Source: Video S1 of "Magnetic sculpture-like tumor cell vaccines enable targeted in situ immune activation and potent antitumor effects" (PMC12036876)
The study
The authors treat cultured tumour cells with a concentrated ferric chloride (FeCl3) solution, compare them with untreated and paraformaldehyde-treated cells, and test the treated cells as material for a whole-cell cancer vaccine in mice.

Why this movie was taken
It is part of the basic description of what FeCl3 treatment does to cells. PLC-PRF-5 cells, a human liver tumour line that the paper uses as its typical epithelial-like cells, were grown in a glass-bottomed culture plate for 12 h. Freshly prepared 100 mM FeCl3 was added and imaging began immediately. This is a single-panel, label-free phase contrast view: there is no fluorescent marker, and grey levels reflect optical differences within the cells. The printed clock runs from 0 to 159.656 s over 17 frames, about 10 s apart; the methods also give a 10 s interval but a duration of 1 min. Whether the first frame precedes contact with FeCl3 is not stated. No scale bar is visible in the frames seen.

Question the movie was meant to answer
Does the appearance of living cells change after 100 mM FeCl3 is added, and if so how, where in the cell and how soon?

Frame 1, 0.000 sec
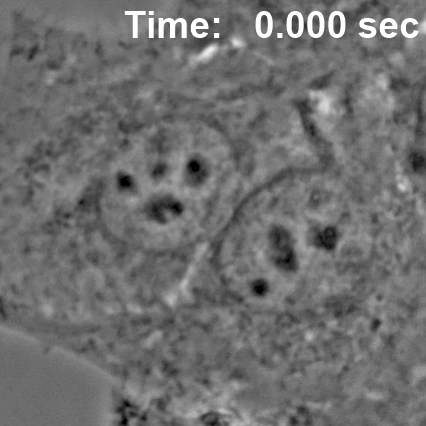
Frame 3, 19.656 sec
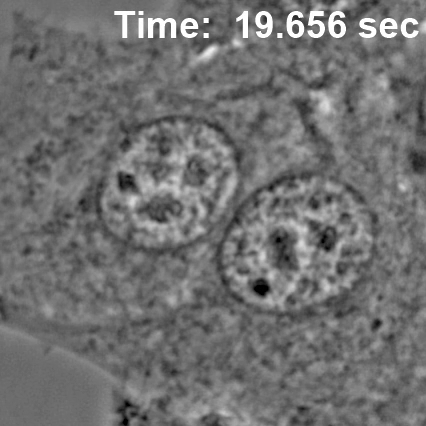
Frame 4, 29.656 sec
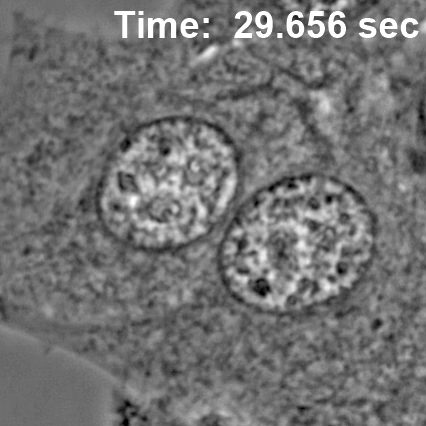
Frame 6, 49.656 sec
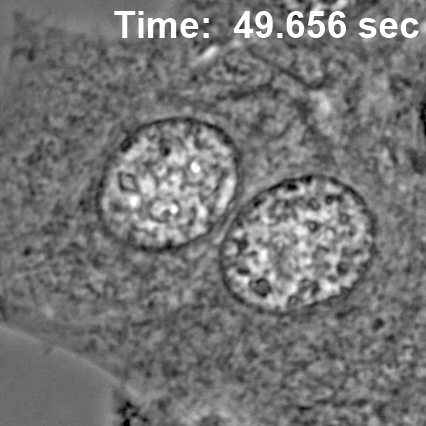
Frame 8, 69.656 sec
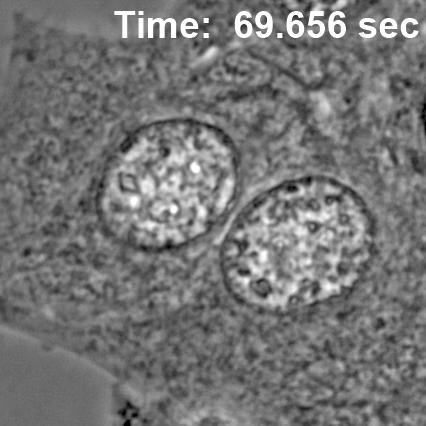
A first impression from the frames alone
Densest nucleolar spot turns into the brightest spot in the nucleus. Seen: in the first nucleus, the nucleolus nearest the second nucleus has a very dark core at 0-9.656 s. A bright spot emerges at about the same place at 29.656 s, is sharp by 39.703 s and stays to the end. A second bright spot forms in the C-shaped nucleolus, near its pale notch. Established: nucleoli are multiphase, RNA- and protein-rich condensates. Inference: this is more than fading. A nucleolar subcompartment may dissolve or hollow out when charges are neutralised, leaving a low-index cavity inside a fixed shell. The second spot may instead be an existing nucleolar vacuole that became visible. The second nucleus's large nucleoli reach mid-grey without such prominent spots, so the outcome is not uniform. A phase halo or a focusing effect could produce a bright centre.

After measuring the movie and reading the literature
Two dark nucleolar cores turn bright in FeCl3
In one of the two liver-tumour cell nuclei filmed after adding iron chloride, the cores of two of eight dark nucleolar patches turned from black to among the brightest points of the nucleus within about 40 seconds; whether material was lost there is untested.

The decisive tests are missing: no refractive index, focus series, nucleolar label or acid-only control exists, so what the bright spots are made of is untested. What is seen is narrow but clear.

A living nucleolus is the densest body in the nucleus and looks dark in phase contrast. After FeCl3 the whole nucleus becomes coarse and bright, as the source paper says. In 2 of 8 dark nuclear patches, both in one of the two nuclei of the only movie of this event, the core does more than fade. In the nucleolus facing the second nucleus the darkest point goes from grey 4 to 250 in six frames, from 3.6 SD below the nuclear mean to 2.7 above; the dark arm of the C-shaped nucleolus does likewise. In that nucleus 51% of the brightest pixels lie on the old cores, against 7% on average and 37% at most when the core map is rotated. Drift is small and debris sharpness steady during the change.

Several measurements speak against a general rule. Two of the four brightest blobs are outside nucleoli. In the second nucleus the old cores hold no excess of bright pixels. Two equally dark cores ended mid-grey or dark. By eye, 4 of 5 whole treated nuclei of the same cell line in Figure 1A keep a dark or grey nucleolus.

What could bright mean? A simulated core that loses density while its shell fades gives a bright centre without a dark ring; plain fading gives no bright centre; a much denser core turns bright with a very dark ring. The surround of the first spot itself brightens, which favours loss but does not settle it, since some combinations were not simulated and the display is clipped. Granules lying over a faded core remain a serious alternative. A resolved vacuole does not fit, because both spots arise where the nucleolus was dark.

The paper's stills give limited support. The single treated nucleus shown by electron microscopy has a dense body, probably a nucleolus, with pale holes, and one MCF-7 nucleolus has a dark rim and paler interior, while its neighbour looks solid. The authors discuss neither; they name local acidity and ionic strength.

Fixatives are known to reshape condensates (PMC9817179), and Fe3+ condenses DNA in vitro. What remains new is a timed optical reversal at two nucleolar cores: a new case of a known kind, probably physical precipitation rather than a living response, with hollowing its likeliest but unproven form.

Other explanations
1. Coarse granules above or below a faded core, or local focusing (about 30%). For: 2 of 4 brightest blobs are outside nucleoli; the nuclear mean rises 109 to 152; nothing happens at the cores of nucleus 2 beyond background. Against: in nucleus 1, overlap with cores beats all 65 rotations. In simulation plain fading alone gave no bright centre; fading plus granules was not simulated. A focus series would decide and does not exist.
2. Contrast reversal in an even denser core (about 20%). For: raising core phase several-fold also gives a bright centre; the lower-left nucleolus of nucleus 2 darkens first (rim 70 to 55 by frame 3) and the left one of nucleus 1 ends with a dark outline. Against: every simulated dense core with a bright centre had a ring at about 0.2 of background or less, whereas the surround of A ends near 147 against a background of 108. Limits: a cavity in an unfaded shell also gave a darkish ring, so only cavity plus fading shell fits; a dense core in a fading shell was not simulated; the display looks high-pass filtered; frame 1 is clipped, so darkening before brightening could be hidden.
3. Pre-existing vacuole revealed (about 5%). A was the darkest point; B arises on the dark arm. A vacuole too small to resolve is not excluded.
4. Drift, whole-field focus jump, spliced frames or bleaching (<5%): small drift, steady debris during the change, smooth traces, no fluorescence.
5. Display clipping exaggerates size and hides ranks but cannot turn black to white.

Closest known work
Nearest opened: PMC9817179 (passages). Paraformaldehyde can create or remove condensate-like puncta in cells: same kind of effect (a fixative reshapes condensates), different agent, no nucleolar core inversion in the passages read. Left as new here: a timed, label-free dark-to-bright reversal at 2 of 8 nucleolar patches under ferric chloride.
PMC12036876 (source, opened): same field and reaction; no nucleolar reversal described.
PMC6679011 (passages): nucleolar refractive index in live HeLa cells rises with hypertonicity, ATP depletion and transcription block and falls in hypotonic medium; no metal salt or inversion seen.
PMC11169520 (passages): nucleolar optical thickness by digital holography; warns that ordinary phase contrast is not quantitative; no FeCl3 seen.
PMC6415217 (passages): hydrolysed Fe3+ condenses DNA and inverts its charge in vitro; not nucleoli.
PMC4927960 (not opened, search result only): nucleolus-like bodies of mouse oocytes compared across fixatives, including acid alcohol.
PMC10698144 (not opened, search result only): nucleic acids and proteins show reentrant condensation with trivalent cations.

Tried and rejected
Rejected: whole-field drift or focus jump; chance overlap in nucleus 1; a resolved pre-existing vacuole; plain fading as sole cause for the two spots. Rejected as a rule: initial darkness does not predict outcome and nucleus 2 shows no core excess of bright pixels. Video S2 cannot test the event. A first simulation had the phase sign reversed (live core bright) and was discarded; a check is the corrected one. Not run: dense core in a fading shell, fading plus granules, and any test of refractive index, focus series, markers or acid control. Eight searches showed no report of nucleolar cores inverting under ferric salt; a limited search.

